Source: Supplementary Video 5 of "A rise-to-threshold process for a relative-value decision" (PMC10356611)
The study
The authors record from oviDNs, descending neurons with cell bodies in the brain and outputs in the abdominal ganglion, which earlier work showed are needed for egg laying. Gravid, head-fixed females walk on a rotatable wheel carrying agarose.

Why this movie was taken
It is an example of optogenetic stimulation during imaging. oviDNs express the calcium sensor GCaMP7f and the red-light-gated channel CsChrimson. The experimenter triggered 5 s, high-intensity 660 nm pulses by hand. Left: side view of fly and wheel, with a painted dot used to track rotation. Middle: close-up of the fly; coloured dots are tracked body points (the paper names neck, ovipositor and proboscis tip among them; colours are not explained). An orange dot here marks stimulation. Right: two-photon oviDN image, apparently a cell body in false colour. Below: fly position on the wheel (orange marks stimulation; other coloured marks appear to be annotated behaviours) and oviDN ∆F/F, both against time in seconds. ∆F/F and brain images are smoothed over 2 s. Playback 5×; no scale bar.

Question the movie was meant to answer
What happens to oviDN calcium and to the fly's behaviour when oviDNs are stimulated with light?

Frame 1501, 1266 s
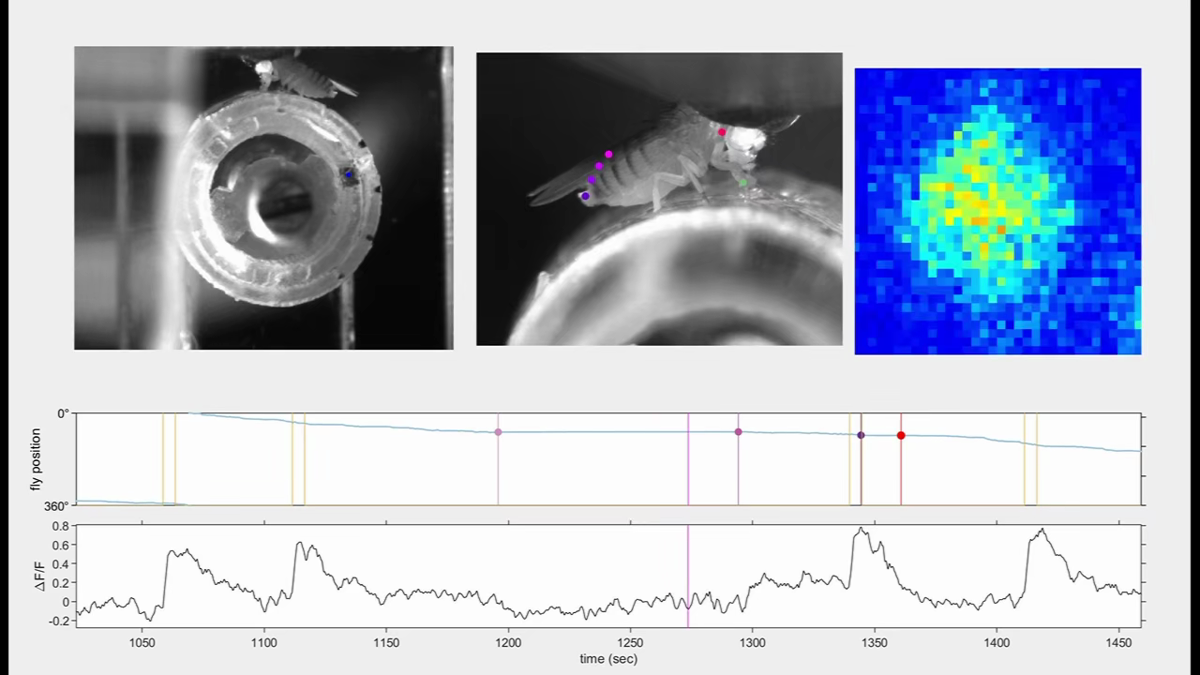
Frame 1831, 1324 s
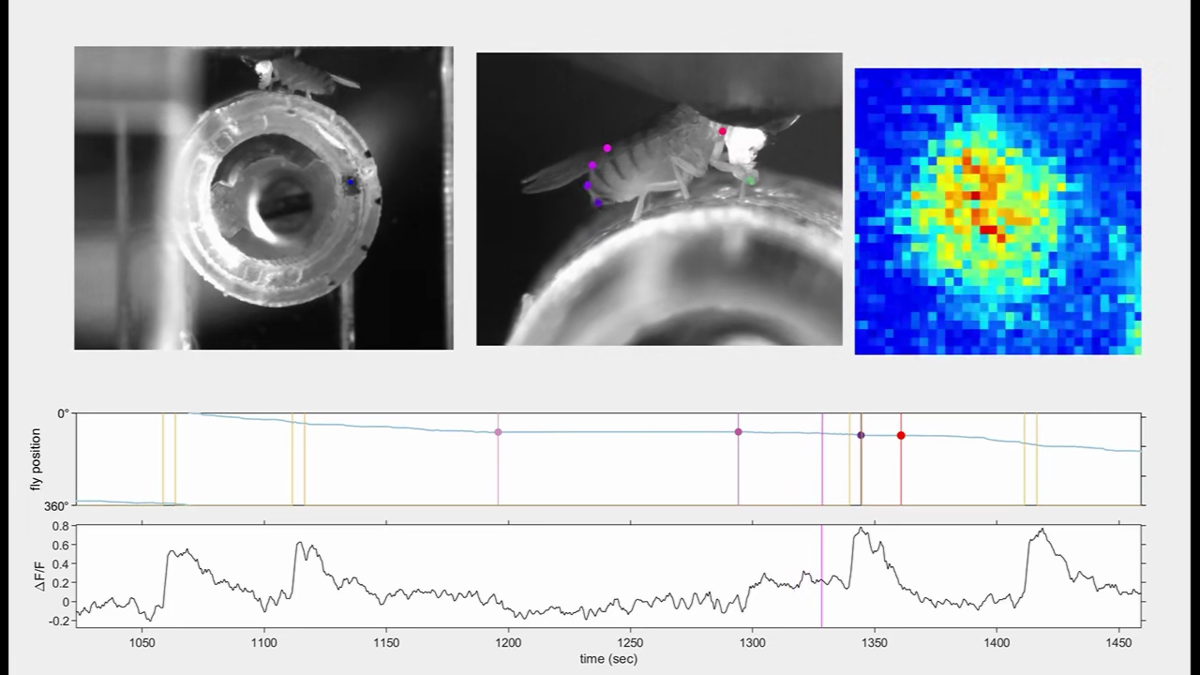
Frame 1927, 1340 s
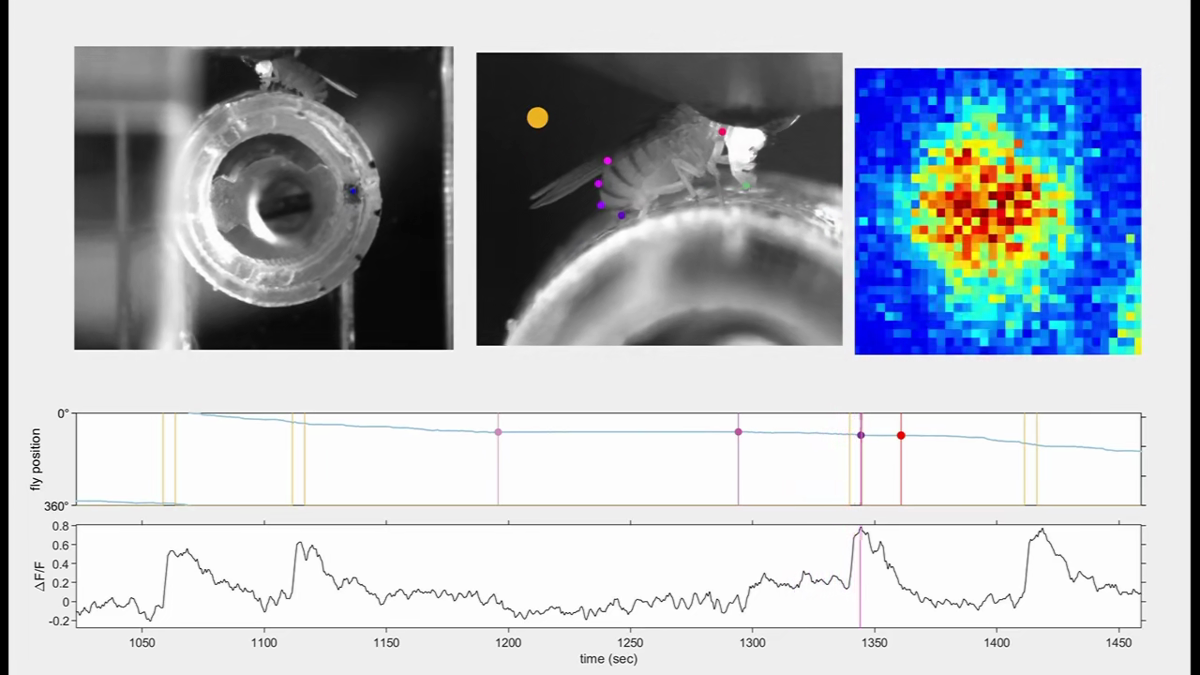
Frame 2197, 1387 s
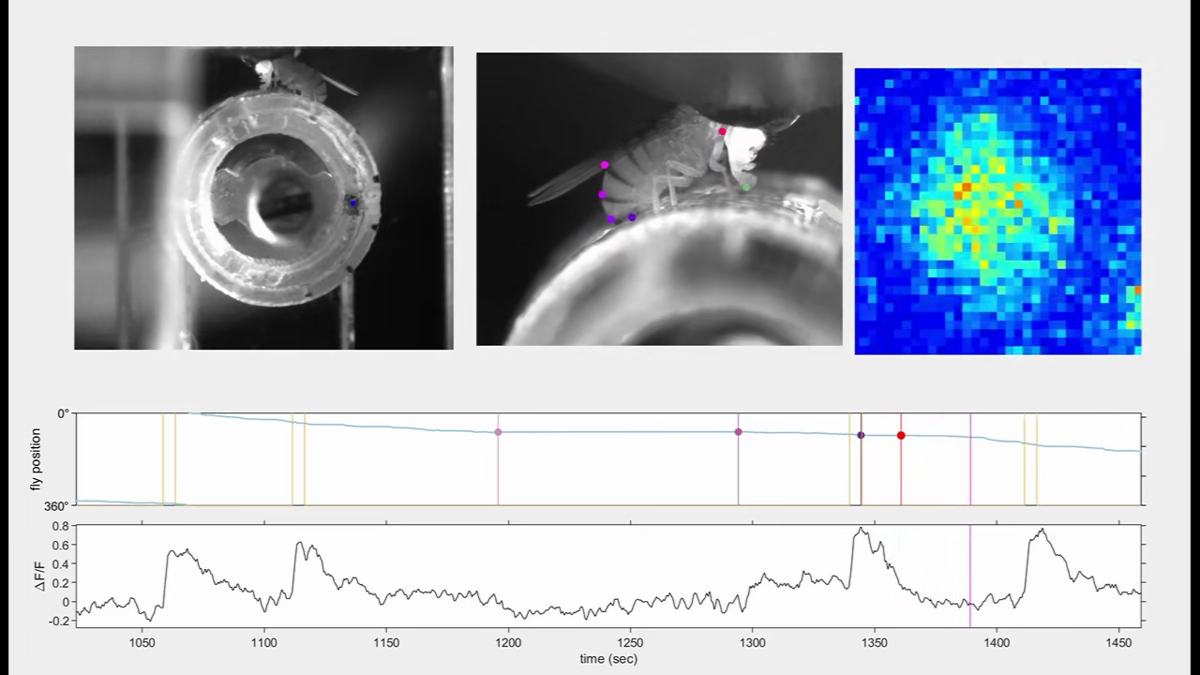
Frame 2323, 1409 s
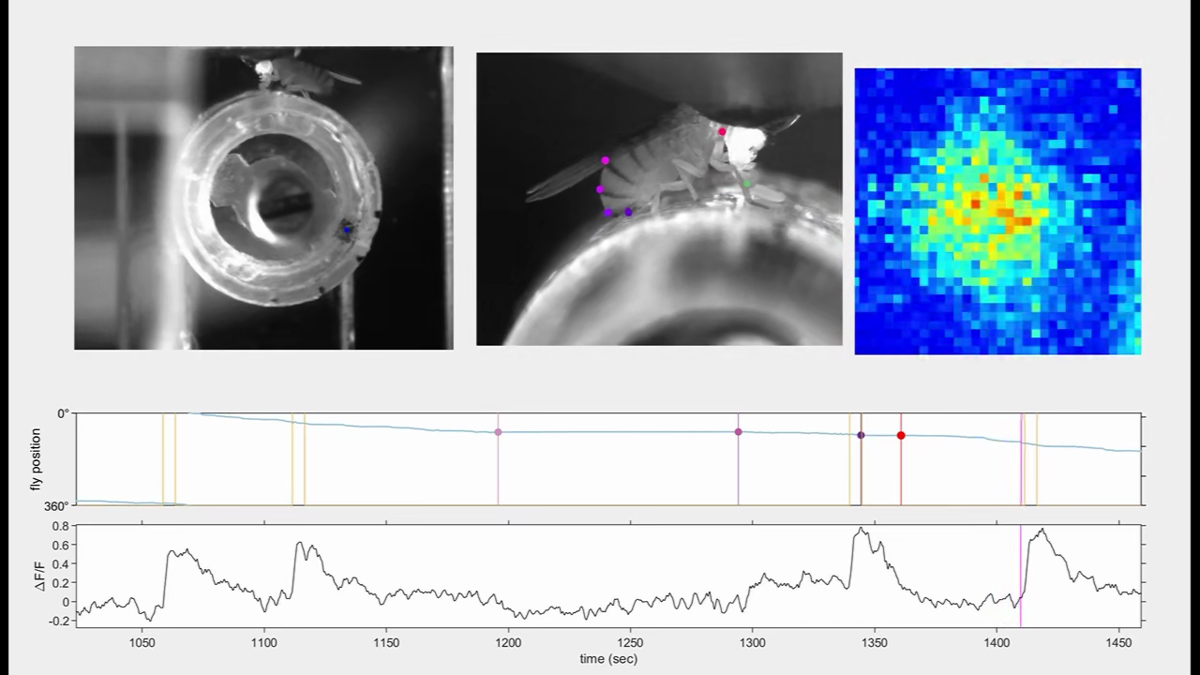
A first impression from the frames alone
An endogenous, stepped oviDN plateau accompanies search, is not explained by walking, and is gone after laying. Seen: ∆F/F rises to about 0.2 within about 5 s as the fly starts moving, then stays near 0.15 to 0.3 for roughly 40 s, although the abdomen dips and lifts repeatedly. After the egg is laid she walks faster, yet ∆F/F stays near zero. Inference: the plateau reflects an egg-in-uterus or search state rather than locomotion or single bends. Its abrupt start hints at a state switch, although smoothing blurs the onset.

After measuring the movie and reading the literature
Egg-laying neuron brightens as the search begins
In one egg-laying event a fly's egg-laying neuron rose within seconds to a steady medium calcium level as the fly began searching and went quiet after the egg was laid; the source paper already plots this trace, and in another fly the same neuron type reached such levels before an egg was released into the womb.

What is untested comes first. No movie images the uterus, blocks ovulation, or gives unsmoothed data, and after laying the fly never takes the plateau posture (0 matched samples). The cause cannot be decided here.

The observation itself is real, in one event of one fly. As the fly leaves ovulation and begins to move the wheel, oviDN calcium rises from -0.03 to about 0.2 in roughly 5-8 s and averages 0.21 until the next pulse. The cell brightens with little background or position change. The last pulse ended over 175 s earlier. At matched walking speed ∆F/F is 0.20 in search, 0.02 before ovulation and 0.00 after laying. So speed alone does not explain it in this movie.

The interpretation is only partly supported. A signal specific to a uterine egg is contradicted in 2 of 2 other imaging movies, two eggs of one fly: long levels at or above 0.14 last 30.5 and 27 s before ovulation, as she walks. An empty uterus then is inferred from the annotation. After laying those movies show only 12-16 s bumps, so quiet after laying is mostly kept. Posture is a live partial rival: after laying, ∆F/F correlates with body length in both (0.45, 0.67), and within the plateau the length correlation is 0.09 at zero lag but -0.65 at another. In Video 4, speed also tracks ∆F/F in search (0.89).

A state switch is not shown. A step fits better than ramps of 12 s or more, but not decisively better than 4-8 s ramps. A long flat plateau from search start is seen in 0 of the 2 other movies; Video 3 has no jump at search start and Video 4 climbs straight into its peak.

The paper already has this. Fig. 2a is this trace, with search start marked; a second egg hovers near the same level after a gradual rise. The text reports an upward inflection often seen soon after search begins, drifting before the peak, and return to baseline after laying. Extended Data Fig. 2 plots the averages with speed, Extended Data Fig. 4 every egg, and Fig. 2c-d raised calcium before egg-yielding but not periodic no-egg pulses.

Best explanation, about 80% and inferred: one variable instance of the paper's subthreshold rise. The nearest other work, on uterine sensory neurons (PMC10244180), concerns egg passage. What is left is whether some eggs step and hold, 1 of 3 movie events here.

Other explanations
1. Egg-in-uterus or search state. For: in the main movie search exceeds before and after at matched speed (0.20 vs 0.02 and 0.00); low before periodic no-egg pulses (Fig. 2d). Against: in 2 of 2 other movies (one fly), long levels at or above 0.14 occur before ovulation, with means of 0.22 and 0.10-0.16 at walking speeds. During ovulation in this movie, ∆F/F is near or below zero although an egg is descending or already held (inferred). As a specific, sufficient cause 8%; as a contributing input it is untested.

2. Discrete state switch at search onset. For: step beats ramps of 12 s or more in this egg. Against: not separable from 4-8 s ramps; Video 3 shows no jump (0.03 before, 0.05 after); second Fig. 2a egg gradual; mean is a ramp. 6%.

3. Posture or locomotion. For: wheel motion and abdomen shortening coincide with onset; weak population correlations in Extended Data Fig. 5c-d; in Video 4 pre-ovulation ∆F/F grows with speed (-0.01 to 0.16) and in search r=0.89 (n=32); after laying, ∆F/F correlates with length in both other movies (0.45, 0.67); posture-matched samples outside search give 0.07 (main) and 0.17-0.27 (other movies before ovulation). Against: posture-matched ovulation gives 0.00 against 0.16 in search (main); faster walking after laying is silent; window correlations with speed only 0.29-0.36. As main cause 10%; a partial posture contribution is plausible.

4. Residual light response: over 175 s gap, half-decay about 5.7 s, negative ∆F/F between. Under 2%.

5. Focus or motion artefact: about 3%.

Percentages are judgements and overlap.

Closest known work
PMC10356611 (source, opened): same trace and neuron; upward inflection at search start, subthreshold drift, baseline after laying. Left over: only whether some eggs hold a flat level after a step.

PMC10244180 (opened, passages): ordered exploration, deposition and ovulation phases; posterior uterine sensory neurons respond to egg progression. The passages read show no oviDN recording in search; they concern egg passage, not a held egg.

PMC10713638 (opened, passages): exploration follows abdominal contortions; abdominal ganglion neurons. The passages read show no oviDN imaging through natural laying.

PMC9616500 (search result opening only): egg-laying choice behaviour and dopamine; not this signal.

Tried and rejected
- Residual light response: rejected (gap and negative ∆F/F between).
- Gross image shift: not seen; fine focus shift not excluded.
- Speed as sole cause: rejected for this movie by speed matching; in Video 4 speed does track ∆F/F before ovulation and in search.
- Abdomen posture: not rejected. No matched samples after laying in the main movie.
- Uterine-egg specificity: fails in 2 of 2 other movies before ovulation (one fly); after laying those movies show only short bumps, means 0.04-0.10, so 'low after laying' is mostly kept.
- Step against ramp: undecided at 4-8 s.
- My first draft overstated two points, now corrected: the 0.2-0.3 values after laying are peaks (10-15 s), not plateaus; and Video 4 has two rises, about 30 s before and about 5 s after search start.
- Videos 1, 2 and 6 not opened: captions show no oviDN imaging.
- Tracking errors near 1203 s lie outside the plateau.

